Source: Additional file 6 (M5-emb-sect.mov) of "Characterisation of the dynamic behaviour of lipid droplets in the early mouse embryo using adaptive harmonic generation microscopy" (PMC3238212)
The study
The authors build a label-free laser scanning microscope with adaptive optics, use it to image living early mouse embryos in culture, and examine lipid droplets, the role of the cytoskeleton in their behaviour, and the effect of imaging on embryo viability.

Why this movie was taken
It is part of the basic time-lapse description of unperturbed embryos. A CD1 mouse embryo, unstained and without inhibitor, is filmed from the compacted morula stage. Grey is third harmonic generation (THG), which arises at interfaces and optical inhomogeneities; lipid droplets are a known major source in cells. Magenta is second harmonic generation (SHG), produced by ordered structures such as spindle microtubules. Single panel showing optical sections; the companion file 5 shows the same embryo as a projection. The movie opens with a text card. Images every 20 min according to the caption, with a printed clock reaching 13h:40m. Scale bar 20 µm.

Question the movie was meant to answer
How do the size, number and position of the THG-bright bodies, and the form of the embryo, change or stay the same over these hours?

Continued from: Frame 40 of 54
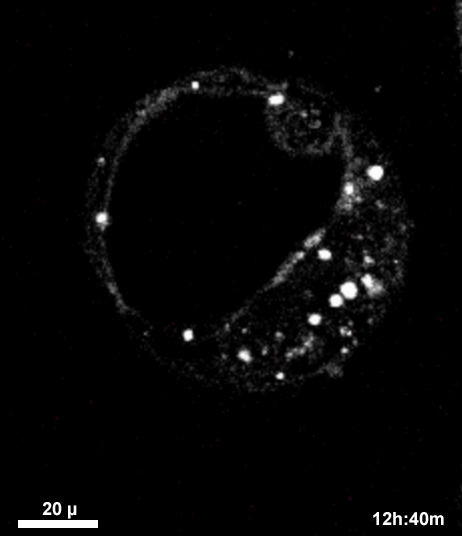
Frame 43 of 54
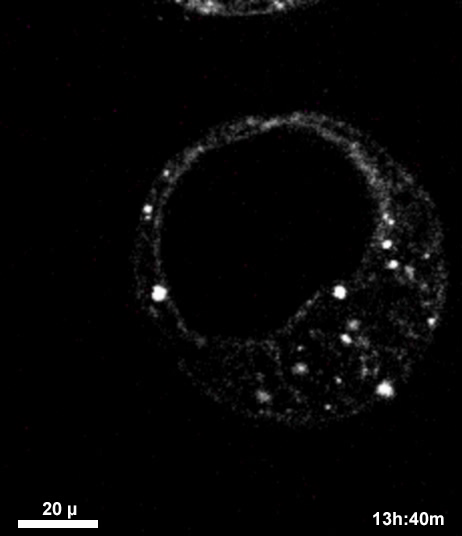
The blastocyst appears to collapse partially and begin to refill. In the 20 minutes to 13 h the blastocoel's section shrinks by about 30%, its long axis falling from about 62 to 51 µm, while the wall at the top thickens from about 3 to 6 µm and the cell mass deepens. The cavity then regains ground each time, to about 56 µm by 13 h 40 min. Tilt or a shifted section could contribute, but the whole-embryo projection also loses about 10% of its area at 13 h, so real fluid loss is likelier, through leaking junctions or a contraction of the wall. Mouse blastocysts in other cultures also collapse (PMC12043133). The rounded cell on the upper right wall is gone by 13 h; I can only guess that its shape change loosened the seal.

In the cell mass, neither fusion candidate holds up. The round body near the upper right junction is two-lobed again at 13 h, and where a touching pair lay at 12 h 40 min there are two separate bodies of about 4 and 2.5 µm at 13 h.

Compared with time zero, this section holds far fewer THG bodies, about 15–20 against 85, mostly compact rather than lumpy. The whole-embryo projection falls as well, from about 150 to 55, so focus and the cavity are not the whole cause. Typical bodies are somewhat larger, about 2.1 µm on average against 1.6 µm, though the largest are not.

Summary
The compacted morula carries a finely divided lipid store, seen label-free because droplets generate THG. From 0 h to about 7 h it stays a solid ball about 70 µm wide whose outer blastomeres bulge and settle, as rounding, dividing and re-adhering cells would. Probable spindles give SHG in this section at 2 h 20 min and 3 h to 3 h 40 min. The companion projection of the same embryo shows further SHG bodies in other planes until about 4 h 20 min and again at 5 h 40 min to 6 h, so divisions are loosely grouped, though none is traced to completion. Droplets often keep their local layout, suggesting confinement by cytoplasm and cytoskeleton, and many gather into lobed clusters that change shape.

Cavitation begins at about 7 h 20 min. Two fluid spaces at 7 h 40 min give way to one by 8 h 20 min. In mouse embryos generally, sodium pumping by the sealed outer epithelium draws in this water. The blastocoel widens to about 51 µm by 9 h 40 min, slows, then reaches about 65 µm by 12 h as mural trophectoderm stretches thin and the presumptive inner cell mass flattens opposite. At 13 h it abruptly loses about 30% of its section and then starts to refill, a probable partial collapse. The embryo is still a blastocyst within a round outline at 13 h 40 min. The file runs on to 17 h 20 min, and the cavity widens again over those hours, passing its earlier size.

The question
The movie answers this fairly well with its companion. Embryo form is clear: solid morula (frames 2–23), cavitation (24–26), single-cavity blastocyst (27–43), with a dip at frame 41. THG bodies per section fall from about 85 at frame 2 to 31 at frame 22 and about 15 at frame 43. The projection falls from about 150 resolved bodies to 95 and then 55, so the decline is not just focus, although overlap makes the early projection count too low. Much of the fall precedes the cavity, so displacement by fluid cannot explain it. Typical diameter rises from about 1.3 to 2.1 µm by frame 22, but the largest stay near 4–5 µm apart from lobed groups. Bodies first occupy all regions, then the cell mass and trophectoderm wall. Fusion is never proven here.

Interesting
1. Droplets may cluster long before they fuse. Lobed groups persist, turn or separate (frames 11–19, 37–41), and every fusion candidate followed onward became lobed or separate again. The paper's finer aggregate movie (Additional file 7) states that aggregates of small droplets move as units for over 7 h, so many large bodies here are probably aggregates. In other mouse embryos clustering is followed by fusion, helped by the protein CIDEA (PMC9256688). Confidence is moderate to high for clustering and low for fusion within this movie. Lipid-mixing assays at higher resolution, with and without CIDEA, would separate them.

2. Loss of lipid is not established. The share of the section occupied by bright bodies rises from about 5% to 7% at 2 h before falling to 4% at 6 h 40 min, and fusion or clustering lowers area without losing volume. Signal saturation also hides true volume. Confidence in consumption is low. Total droplet volume from full stacks with a neutral-lipid dye, with and without inhibitors of lipolysis, would test it.

3. The blastocoel may form by joining lumens, but the evidence is weak. Two spaces precede one (frames 25–27), yet the single cavity covers only about a third of the smaller space's place, so that one could have drained, left the plane or been a vacuole. Membrane labelling with an extracellular dye, imaged every minute or two, would show whether they exchange fluid.

4. The partial collapse follows the appearance of a rounded wall cell by one frame (frames 40–41). Confidence is moderate for the collapse and low for a link. Junction and chromatin labels at minute intervals would show whether a dividing trophectoderm cell opens the seal.

